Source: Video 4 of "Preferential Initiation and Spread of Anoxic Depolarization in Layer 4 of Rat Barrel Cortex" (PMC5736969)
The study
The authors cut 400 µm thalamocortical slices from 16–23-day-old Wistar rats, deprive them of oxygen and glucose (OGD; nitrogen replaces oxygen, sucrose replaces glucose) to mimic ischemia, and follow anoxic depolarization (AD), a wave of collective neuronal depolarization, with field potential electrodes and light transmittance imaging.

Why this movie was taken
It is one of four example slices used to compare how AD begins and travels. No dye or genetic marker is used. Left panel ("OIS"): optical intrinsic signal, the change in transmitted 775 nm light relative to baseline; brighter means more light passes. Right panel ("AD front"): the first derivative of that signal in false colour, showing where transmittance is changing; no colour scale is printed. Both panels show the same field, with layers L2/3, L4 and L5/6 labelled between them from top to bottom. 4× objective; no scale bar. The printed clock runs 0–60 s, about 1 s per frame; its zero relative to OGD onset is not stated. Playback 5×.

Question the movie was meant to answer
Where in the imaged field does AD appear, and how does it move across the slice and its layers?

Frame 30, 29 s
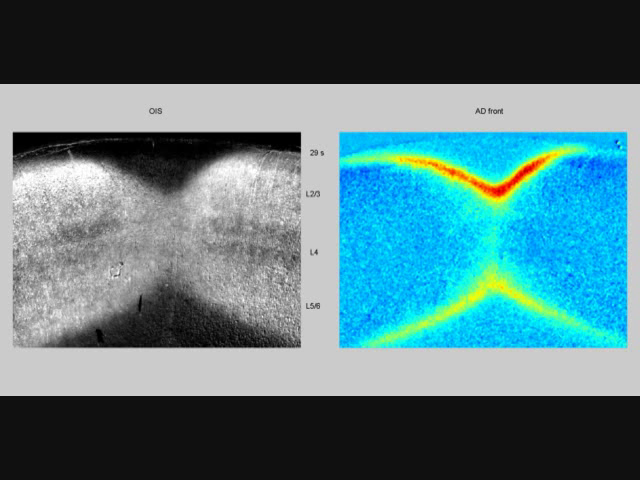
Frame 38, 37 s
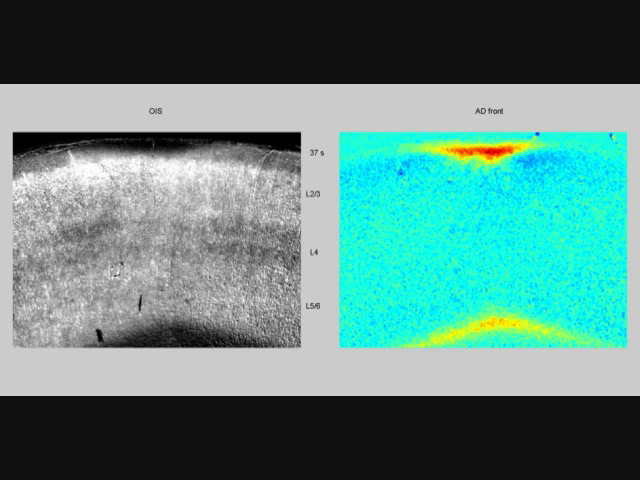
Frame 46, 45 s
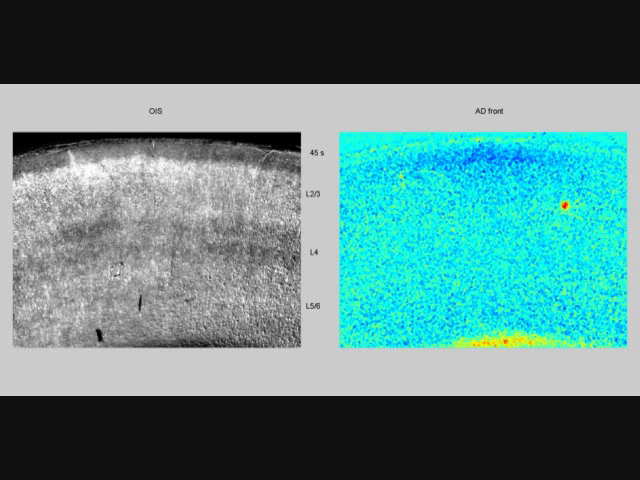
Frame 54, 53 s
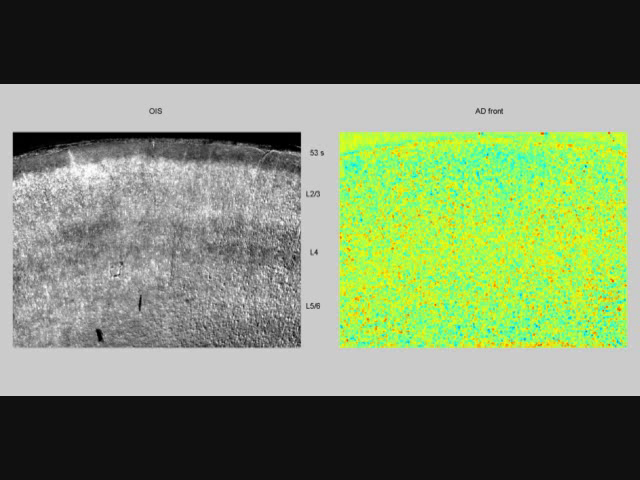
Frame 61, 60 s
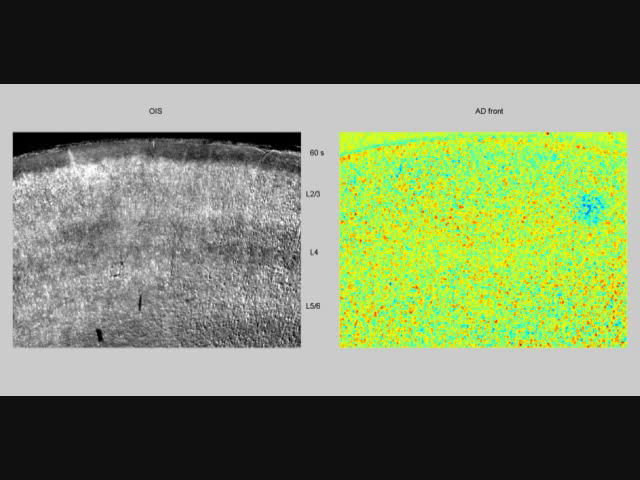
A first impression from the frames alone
A thin radial line persists along the collision seam after the waves annihilate. Seen: about 4-5 s after contact, the derivative shows a narrow dark (falling) line inside the fading haze of the seam. From about frame 33 a fine, nearly straight dark line is visible in transmittance at the same lateral position, and it stays to the end. The notes describe the seam as vanishing. Inference: two swollen territories expanding toward each other may compress or crease the last-recruited strip, or cells recruited from both sides may end in a different structural state. Alternative: a radial vessel or slice scratch, since a faint radial streak lies at a similar lateral position deeper in L5/6 before AD. In that case the coincidence with the seam is accidental, or the structure affected where the waves met.

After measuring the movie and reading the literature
Line near the seam matches an older streak
A thin dark line appears beside the place where two waves of oxygen-loss depolarization met in one rat brain slice, but it sits on a fine streak visible in the paper's reference photograph of that slice and no such line marks the meeting place in three other slices, so it is very probably not a scar of the collision.

When cortex loses oxygen and glucose, a wave of depolarization crosses it and the tissue turns more transparent. Here two waves met, and the first reader asked whether a thin dark line left nearby was a crease made by the collision.

What cannot be tested comes first. Raw baseline frames are not published, so I could not look for the line before normalisation or map tissue displacement. The movie itself shows no outstanding line there before the waves arrive, but its levels are then very low.

The line is real. It is the darkest near-vertical segment in its depth band, darkens around frames 31-33 and lasts to the end. It is close to the seam but not on it: the seam is nearly vertical at x 166-171, whereas the line is tilted, 4-8 pixels (30-60 um) to the right, and much shorter. In the derivative, haze and falling line are separate. The closeness counts against me: only 6% of similar windows hold so dark a line.

The main evidence is in the paper's own figure. In the one photograph of this slice, a fine bright streak matches the line in place, tilt and length to about 2 pixels. A second landmark confirms the registration to about 1 pixel.

Other slices agree. In 0 of 3 other collision movies does an outstanding dark line lie on the seam. Of 8 dark lines measured away from any seam, in five movies, 5 also deepen after the local wave; 3 do not within the same time. Those lines were chosen because they end dark, which favours that result.

How the streak darkens is untested. The movie divides by baseline brightness, which makes a bright structure tend to look dark. Yet the line continues to darken relative to its flanks, and in Video 2 a streak dark in the photograph also comes out dark, so division is not enough. I infer that swelling shifts or closes the streak. The same group reported that cells and vessels drift after anoxic depolarization in this preparation, over minutes. Whether this streak is a vessel, a cleft or a slicing mark is unknown.

So the observation holds in part, and the collision-scar reading is not supported. It remains possible, in this single slice, that swelling from two sides accentuated the change. The finding is mainly a caution about reading fine lines in baseline-normalised movies.

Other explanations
1. New crease or scar made by collision: about 3%. For: 1 of 1 line here within 30-60 um of the seam, darkening within about 5 s of contact, 6% chance placement. Against: photograph streak; offset and tilt; 0 of 3 other seams.
2. Old streak, its change accentuated by swelling from two sides: about 5%. For: contrast grows after contact. Against: 5 of 8 lines away from seams also deepen. Cannot be excluded in one slice.
3. Old streak pinned the meeting place: about 2%. For: proximity. Against: activation time is smooth across it and the seam runs straight beyond its ends.
4. Compression or scaling artefact: under 1%. One fixed tilted position for about 29 frames, present in both panels.

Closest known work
PMC5736969 (source, opened): same slice and collision, streak in the photograph, line not discussed.
PMC6305551 (opened by passages), nearest: same group, preparation and OIS formula; tissue drifts horizontally and vertically after aSD and vessels change appearance or disappear. Differs: drift is reported over minutes, no collision seam in the passages read. Left as new: only that one radial streak near a seam changed contrast within seconds, which is not shown to depend on collision.
PMC7643106 (opened by passages): edema displaces neurons from electrodes after aSD; no imaging of seams.
PMC3430631 and PMC3137632: search results only, not opened.

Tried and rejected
A check failed on an import. Row-by-row line search was consistent only at y 250-280; a tilted search was used instead. Pure I0 division was rejected. Pre-AD segment search found no outstanding line here, a result against a visible pre-AD trace in the movie, though levels there are only about 25-35. A general sign rule (DIC bright gives OIS dark) was narrowed because Video 2 contradicts it. Earlier I counted Video 2 as the only other collision; activation maps showed seams in Videos 5 and 7 too. A late-activation maximum at Video 1's right edge was not counted as a collision. An automatic pia landmark failed, so registration rests on the upper-left streak.

